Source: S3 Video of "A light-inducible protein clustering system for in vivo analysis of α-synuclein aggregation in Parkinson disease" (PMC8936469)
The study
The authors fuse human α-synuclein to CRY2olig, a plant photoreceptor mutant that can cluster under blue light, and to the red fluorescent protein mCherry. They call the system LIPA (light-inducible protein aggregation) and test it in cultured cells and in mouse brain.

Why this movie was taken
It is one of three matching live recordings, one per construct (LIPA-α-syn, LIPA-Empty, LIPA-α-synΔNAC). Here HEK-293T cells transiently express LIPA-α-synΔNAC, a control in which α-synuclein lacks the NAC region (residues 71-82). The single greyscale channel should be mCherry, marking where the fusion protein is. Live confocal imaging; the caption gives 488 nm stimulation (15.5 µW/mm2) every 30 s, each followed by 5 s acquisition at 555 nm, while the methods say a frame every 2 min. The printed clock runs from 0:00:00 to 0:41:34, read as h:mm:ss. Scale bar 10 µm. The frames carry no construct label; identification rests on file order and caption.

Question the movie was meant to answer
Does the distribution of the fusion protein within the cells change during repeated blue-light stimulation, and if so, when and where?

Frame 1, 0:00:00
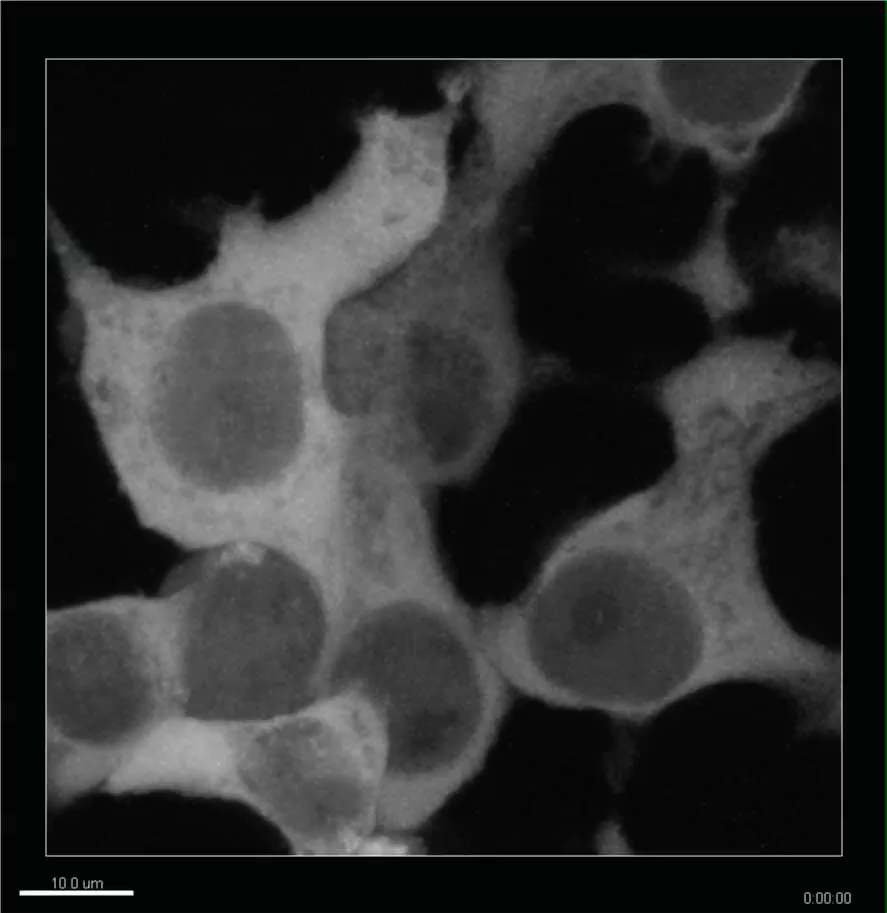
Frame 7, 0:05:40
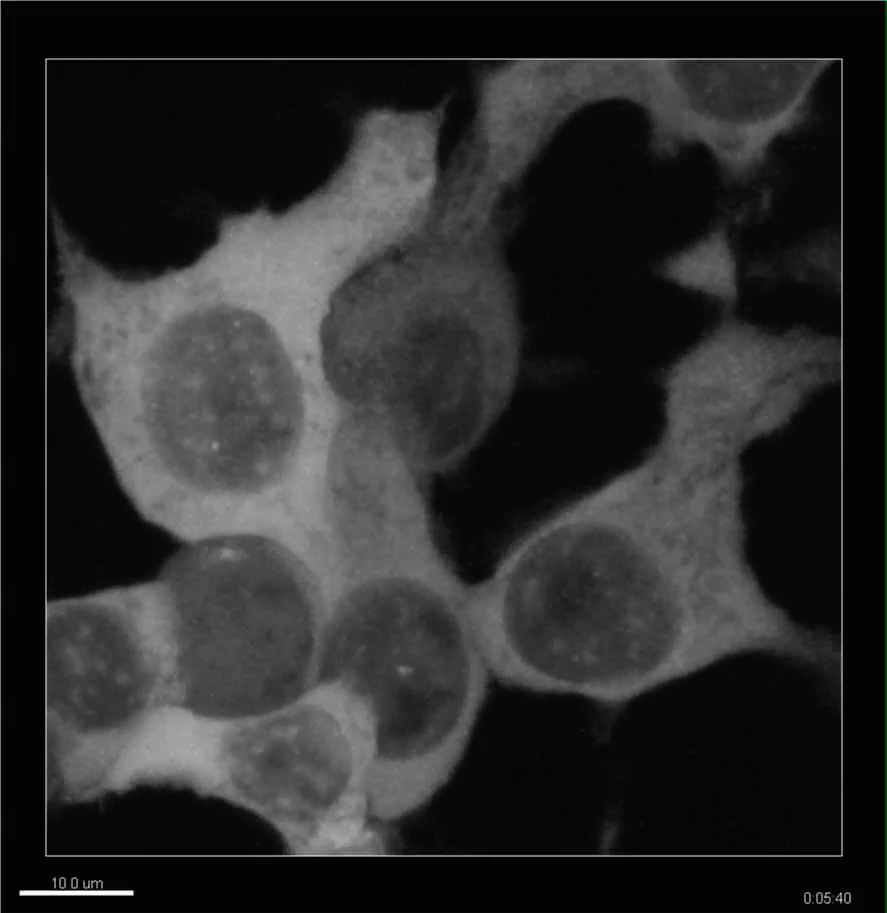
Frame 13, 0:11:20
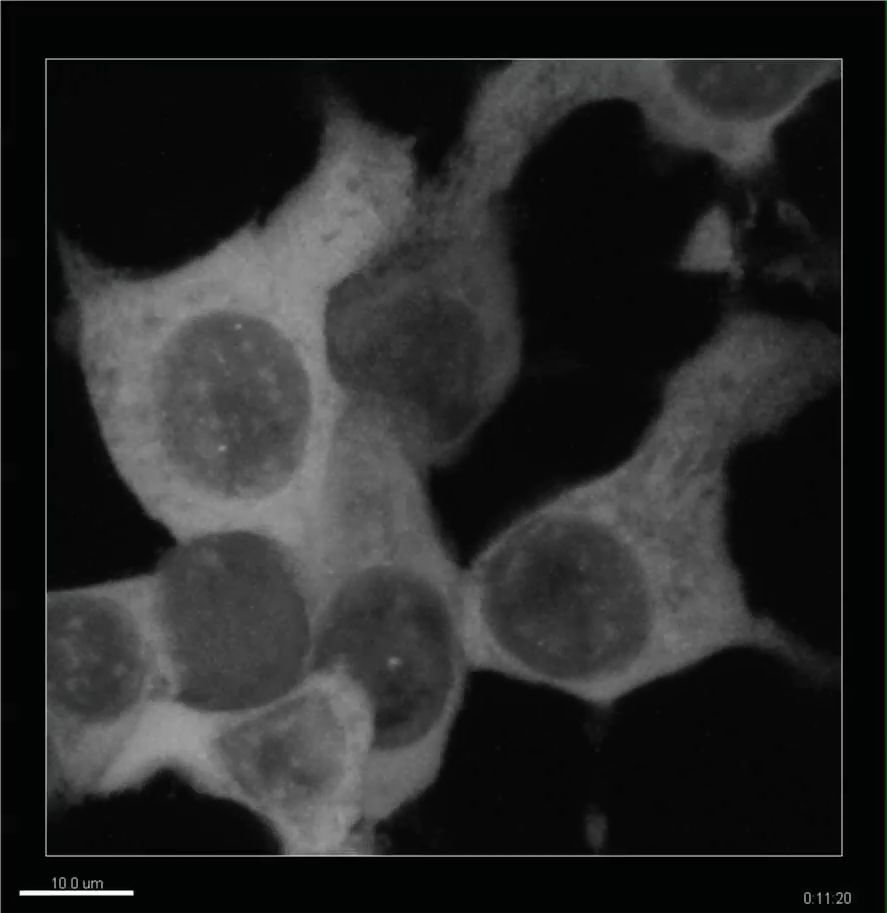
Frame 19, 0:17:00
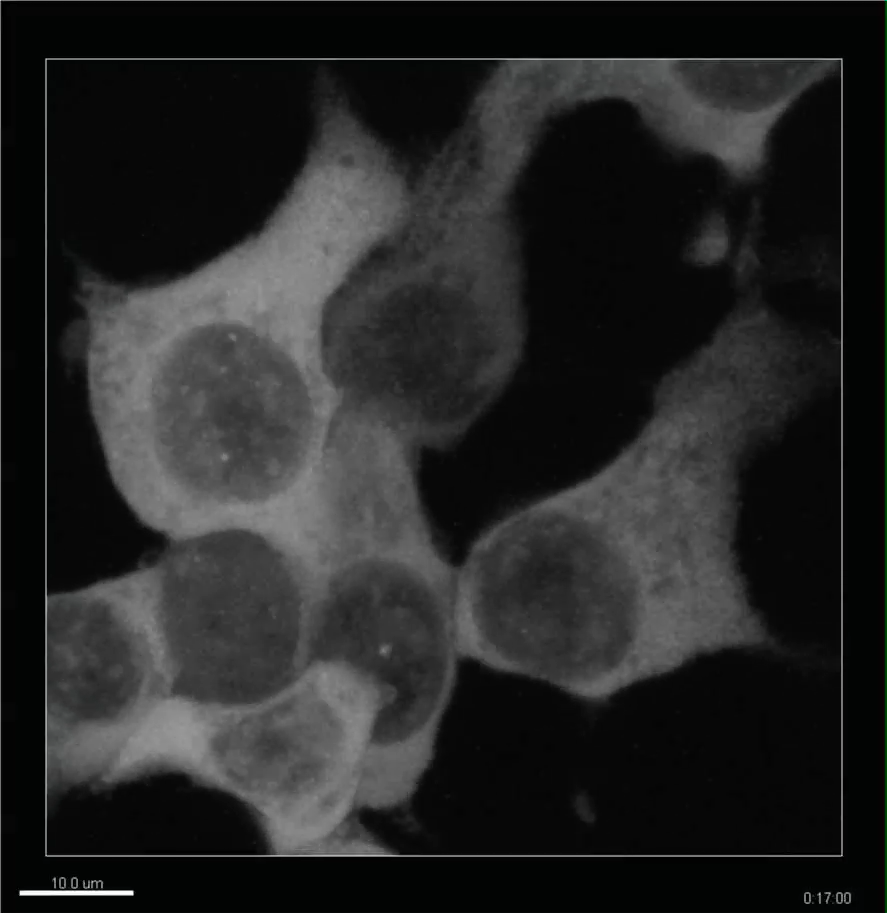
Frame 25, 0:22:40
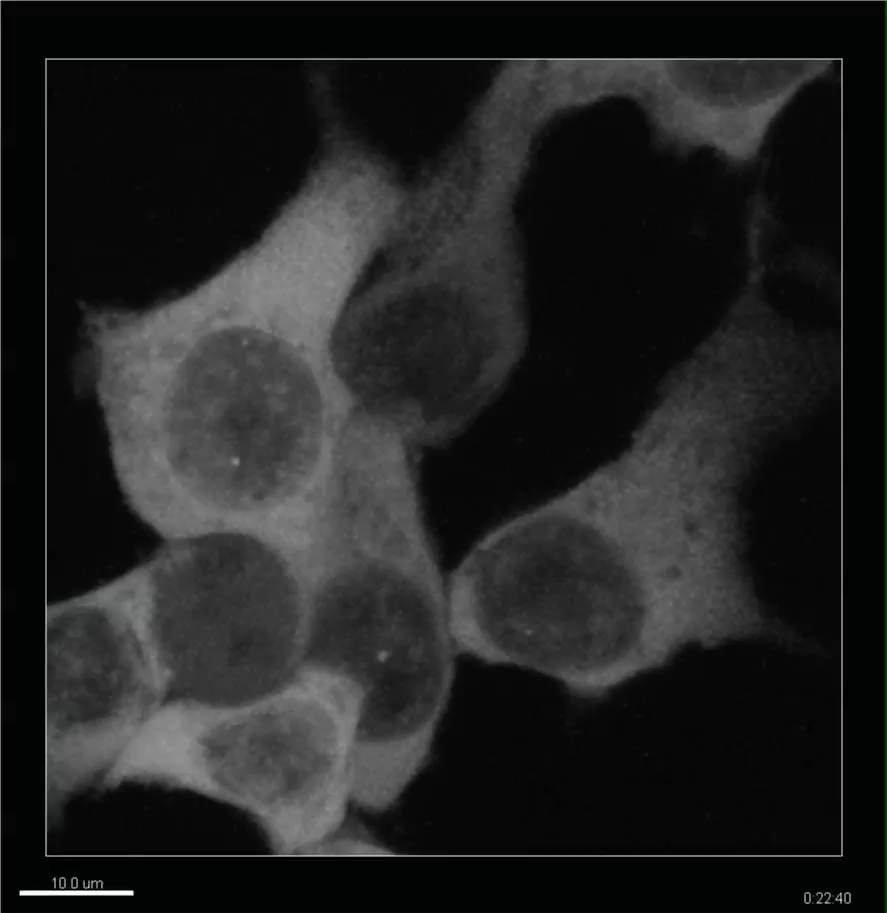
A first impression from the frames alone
The NAC-deleted control still clusters, but only in the compartment that holds less of it. Seen: nuclei are smooth at 0:00:00 and carry foci and patches by 0:01:53, while the cytoplasm stays diffuse to 0:41:34 although it holds about twice the mCherry signal. The background presents this construct as an aggregation control and mentions no nuclear response. Known: CRY2olig gathers at sites overlapping nuclear speckles in HeLa cells (PMC5482817). Inference: the nucleus supplies scaffolds, so the clustering threshold depends on compartment, not only on fusion concentration. The same nuclear response in the matching recording without α-synuclein suggests that the optogenetic module causes it. If so, LIPA constructs carry a nuclear background that aggregate scoring should subtract. One pre-response frame, no dark control, and a possible small focus change in the first step limit the causal claim.

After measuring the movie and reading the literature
Non-clumping control protein still gathers in cell nuclei
In one movie, a light-driven protein meant to be the control that does not clump forms spots and patches in 4 of 6 measured nuclear profiles by the first image after blue light, while no clusters are seen in the brighter cytoplasm; a referee had already pointed this out in the paper's published review file.

What cannot be settled here comes first: there is one pre-light frame, no dark live recording and no speckle marker, so light as cause and the identity of the nuclear sites are inferred.

In the control meant not to aggregate, nuclei change. At 0:00:00 the fusion protein is nearly uniform in most nuclei; by 0:01:53 foci and patches have appeared and then keep their places. This is clear in 4 of 6 scored profiles (for example A 2.2 to 5.0 %, B 2.6 to 6.7 % texture), weak in one and absent in one round profile that may not be a nucleus. Cytoplasmic texture stays flat at that step in the two measured cells with structure-free cytoplasm, one of them about 1.7 times brighter than its nucleus. A third cytoplasm, full of dark tubules, becomes more textured without visible foci, so it is no clean negative. The nuclear pattern is poorly correlated across the first step and well correlated afterwards. Edge sharpness is unchanged, but one nucleolus changes, so a small z shift remains possible.

The same step appears in LIPA-Empty, which has no synuclein: 6 of 6 scored nuclei rise, 3 of them in clean regions, and visible cytoplasmic clusters follow much later in the brightest cells. One of two cytoplasmic regions there rose too. Full-length LIPA-alpha-syn, judged by eye, clusters mainly outside nuclei. The likeliest source is therefore the CRY2olig module. In HeLa it gathers at once at SC35-positive speckles, though there it also clusters in cytoplasm. That clustering depends on compartment as well as concentration fits these movies; a threshold was not measured, and passive exclusion may explain some diffuse patches.

The finding is not new. In the published review file, Reviewer 1 describes nuclear aggregation in delta-NAC without cytoplasmic follow-up, citing this video. The Discussion reports nucleus-first clustering only for LIPA-Empty, while the Results and Fig 1C, H and I keep delta-NAC at zero. Article and movie thus differ on what counts as an inclusion. Subtracting a nuclear background is reasonable advice, but scoring of large inclusions may be little affected.

One extra point: in Fig 1G the delta-NAC panel labelled 0 min shows the late cell layout, close to the 40 min panel and frame 45, and already has foci. Only the movie shows the baseline. This is a visual comparison and says nothing about why.

Cheapest test: SC35 or SON co-labelling before and two minutes after light, with a light-insensitive CRY2olig.

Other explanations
1. Focus or z shift revealing existing nuclear texture: about 7 %. For: nucleolar ring in C changes, D mottled at t0, one S2 cytoplasm ROI also rises. Against: equal edge sharpness, four nuclei change together, persistence, and a separate LIPA-Empty recording steps at the same point.
2. Passive exclusion or redistribution without clustering: about 8 %. For: many features are diffuse patches; nuclear mean barely changes (A 85 -> 87). Against: 0.6 um foci 1.6-2.1x local background in A and B.
3. Residual synuclein-driven nuclear assembly: about 3 %. Against: LIPA-Empty does it; full-length does not do it clearly (by eye).
4. Light-stress bodies: about 2 %. Against: onset under 2 min; not tested directly.
Separate limit: cytoplasmic clusters below resolution are not excluded. Fig 1D shows a small filter-retained mCherry rise for delta-NAC at 12 h under other light.

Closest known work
Nearest: PMC8936469 (opened), same movie; its review file states the finding and the Discussion gives the LIPA-Empty equivalent. Left over: only the per-nucleus numbers and the Fig 1G baseline mismatch.
PMC5482817 (opened at relevant passages): mCherry-CRY2olig in HeLa gathers at a nuclear location immediately after light and co-localises with EGFP-SC35. Same module and speed; differs in cell type, no synuclein fusion, and clusters in cytoplasm too. It says the nuclear gathering had been described earlier.
PMC12221657 (opened for nucleus/nuclear/NAC): later LIPA paper; matched passages carry no nuclear-background result.
PMC10638290 and PMC5601944: search results only, not opened. A mammalian CRY2 photobody paper was sought and not returned.

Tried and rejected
First tracking pass (phase correlation) drifted off nuclei B and C and cytoplasm C, giving false late rises; replaced by template matching. Only cytoplasm B, whose ROI stayed in place, is quoted from a check as a negative. Cytoplasm A bottom (edge) and C (tubules) are unsuitable as smooth controls, and their rises are reported. Late rises in E reflect its shrinking profile. Three S2 nuclear ROIs straddle edges and carry little weight. General refocus tested and not found. The measure detects visible cytoplasmic clusters (S2 bright cytoplasm 2 -> over 10 %). Fig 1G compared by eye, as figure files were not available to scripts. Nuclear texture in S1 and S4 was not quantified.

